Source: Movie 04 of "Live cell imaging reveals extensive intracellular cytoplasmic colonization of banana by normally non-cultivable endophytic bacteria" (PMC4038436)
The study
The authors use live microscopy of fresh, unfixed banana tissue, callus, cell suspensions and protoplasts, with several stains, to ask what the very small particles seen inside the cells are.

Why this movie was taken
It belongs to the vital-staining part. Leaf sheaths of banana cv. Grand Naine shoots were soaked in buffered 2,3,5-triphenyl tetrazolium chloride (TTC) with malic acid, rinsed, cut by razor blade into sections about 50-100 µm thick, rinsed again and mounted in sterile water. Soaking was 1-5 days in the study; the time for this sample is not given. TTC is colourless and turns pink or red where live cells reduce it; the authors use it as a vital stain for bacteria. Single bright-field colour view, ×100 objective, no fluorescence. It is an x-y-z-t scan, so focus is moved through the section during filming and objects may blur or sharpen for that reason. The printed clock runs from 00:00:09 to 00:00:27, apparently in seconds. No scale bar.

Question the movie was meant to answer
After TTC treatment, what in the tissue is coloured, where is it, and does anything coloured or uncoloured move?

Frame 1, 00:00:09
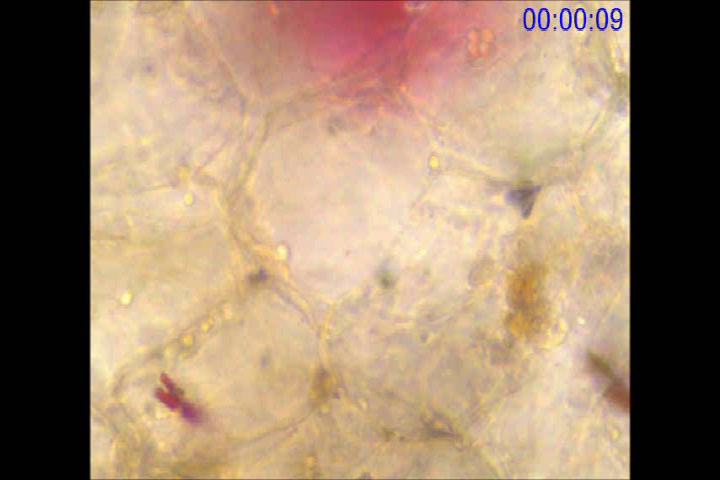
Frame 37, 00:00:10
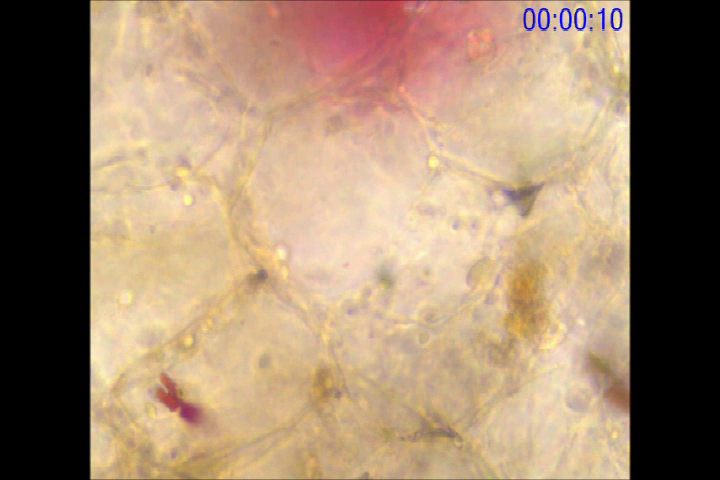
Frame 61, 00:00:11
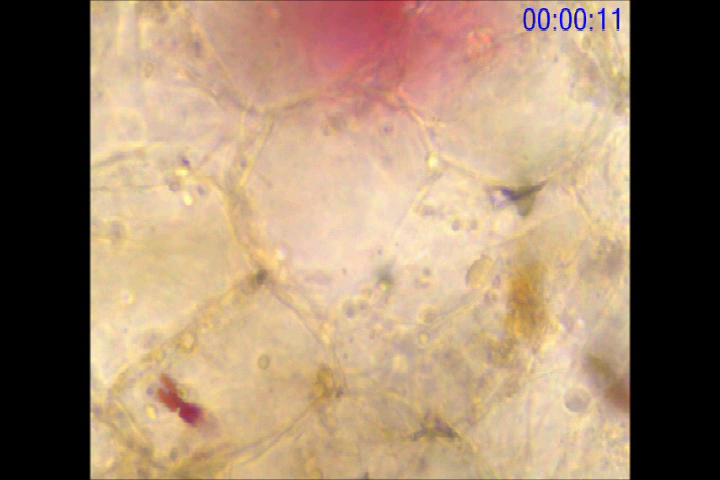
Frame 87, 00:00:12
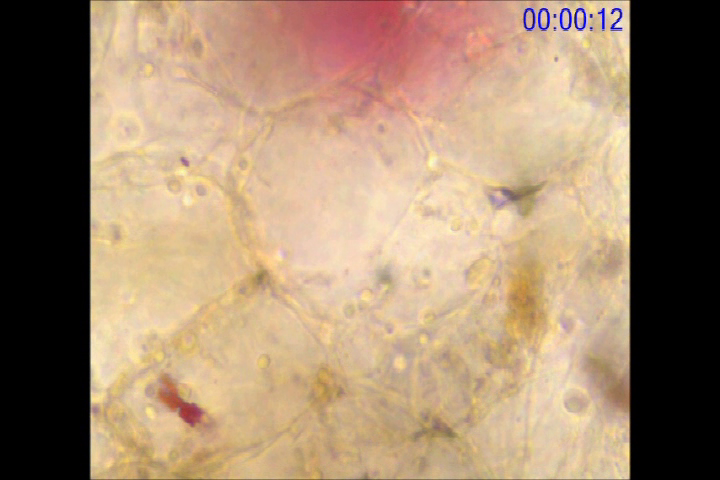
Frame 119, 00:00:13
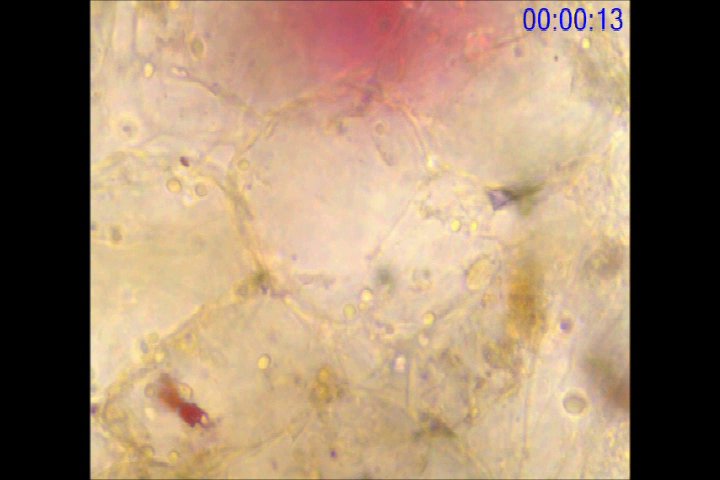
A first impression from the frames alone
Loose reddish minute bodies move next to fixed bodies of similar tint. Seen: a minute reddish speck in the clear cell shifts away from the stained mass during 00:00:09-00:00:13. A reddish speck moves again in that cell in the later, steadier view. A small reddish body in the lower tissue moves by about its own length per second (frames 141-199) while its reddish neighbour stays fixed. Known: formazan is insoluble and can sit in bacteria, on plant organelles or as free crystals. Inference: these are reduction-positive particles free in fluid. The late movement suits Brownian motion, but the early, more one-way drift could include flow, settling or weak motility. Identity between the early and late specks is not established.

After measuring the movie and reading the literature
Pink-stained specks jiggle inside banana cells
In dye-treated banana leaf tissue, a few tiny pink specks wander, mostly at random, while similarly tinted neighbours stay put; the paper already reports this, and the film cannot tell whether the specks are bacteria, plant organelles or dye grains.

First, what is missing: killed TTC-treated tissue, long tracks at fixed focus, and DNA or FISH on the same moving body. None can be run from this film, so identity stays open.

The first reader's observation holds. After TTC most colour is fixed: a diffuse pink zone, brick-red masses, a pink needle and dark red dots. A few minute pink bodies are loose. All 3 of 3 named tracks move: a clear-cell speck shifts 23 px over frames 1-106, one wanders nearby over frames 388-505, and a lower body moves about its own length per second. Squared displacement at 0.8 s is 16-58 px^2, against 0.2-0.4 for three static tinted bodies. Movement is local, on a still background, and the second pass is not reversed footage.

The tint is real in this comparison. Median green excess is 0.61 and 0.54 over 30 detections here; 584 detections in two untreated sections had none above 0.4; safranin tissue gave 0.61. These are repeated detections of few bodies. Against: some detections here fall below 0.4, camera settings differ, and a fixed dot runs from 1.13 to -0.09 with focus.

The motion looks random in 2 of 3 named tracks (exponents 0.83, 0.94) and 5 of 5 automatic tracks. The early track leans one way (p 0.014, lost after correcting for five tracks), so flow, settling or weak motility stay open there. Power against weak motility is low (0.14-0.22). Passive diffusion is about 70% likely.

Motion does not identify the bodies. In the paper's Enterobacter culture, 231 of 276 tracks first looked directed, but they shared one direction; with that flow removed, 28 of 276 remained. Known bacteria there look nearly passive too, with fast swimmers possibly dropped by the tracker. Tetrazolium salts also colour mitochondria in fresh animal tissue, loose plant organelles jiggle in vacuoles, and a formazan-like needle lies in this field. Fig. 3E,F shows SYTO-9 dots after TTC, not the same moving body. 'Reduction-positive' is inferred: a free grain need not sit where reduction happened.

The paper already states the result in this movie's caption and its TTC section, and says the motion resembles Brownian motion. Only measurements are added, so the finding scores low.

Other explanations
1. Live endophytic bacteria (authors' reading), about 35% as identity. For: speck size, brief rod-like shape, SYTO-9 dots after TTC (Fig. 3E,F), and culture bacteria that also look passive after flow removal. Against: no same moving body in both channels, no killed control in the passages read.
2. Plant organelles or vesicles that reduced TTC, about 35%. For: TTC-type salts colour mitochondria in fresh animal tissue; loose organelles show Brownian motion in plant vacuoles. Against: the paper gives plastids and mitochondria as 2-5 um and static; no scale here to compare.
3. Free formazan grains, about 25%. For: a straight pink needle and irregular red masses in the same field; formazan is insoluble (established knowledge). Against: no direct test. Other identities, about 5%.
4. Flow, settling or weak motility in the early track, about 30%. For: p 0.014 uncorrected. Against: focus was moving, one track of five. In the late and lower tracks, strong directed motion is unlikely (power 0.86-0.93) but weak motility is not excluded.
5. Drift, focus or codec artefact as the whole motion, under 3%: static neighbours stay within 0.4 px^2.
6. Tint wholly optical, about 10%: untreated specks lack it, but camera settings differ between movies and tint varies with focus.

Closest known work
Nearest: PMC4038436 (source, opened). Same observation in the same movie; it calls the bodies live bacteria. Left as new: only the measurements of motion and colour.
PMC3466136 (opened by keyword): lace plant mitochondria and chloroplasts in Brownian motion in vacuoles; untinted, organellar.
PMC2007800 (opened): tetrazolium salts colour mitochondria and nuclear structures in fresh animal and human tissue; no moving particles.
PMC3366950 (opened by keyword): TTC makes formazan granules at E. coli poles; no plant tissue.
PMC7912260 (opened by keyword): same group, motile micro-particles in grape cells, with FISH and DNA stains; no TTC passage returned.
PMC8967353 (opened by keyword): same group, over 100 plant genera; no TTC passage returned.
PMC4455319 (opened by keyword): banana peri-space bacteria, mostly static, some moving, by SYTO-9; cites TTC as a vital stain.

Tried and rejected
- Culture bacteria as proof that tissue specks move differently: looked strong (231 of 276 directed) but was bulk flow; rejected.
- Reversed or repeated footage: a refocus return, not a copy.
- Stage drift: too small for the clear-cell tracks; comparable with the lower body's net shift, not its jitter.
- Early and late speck as one body: the early one fades near frames 106-115, the later one appears near 377-393; not established.
- Hue of a single body as proof of formazan: changes with focus.
- Physical diffusion coefficient: no scale bar.
- Second lower track, frames 385-528: the body leaves at the frame edge and the signal is low; its diffusive result is not used.
- First tracking script failed for memory.
- Searches found no independent critique of TTC in banana.

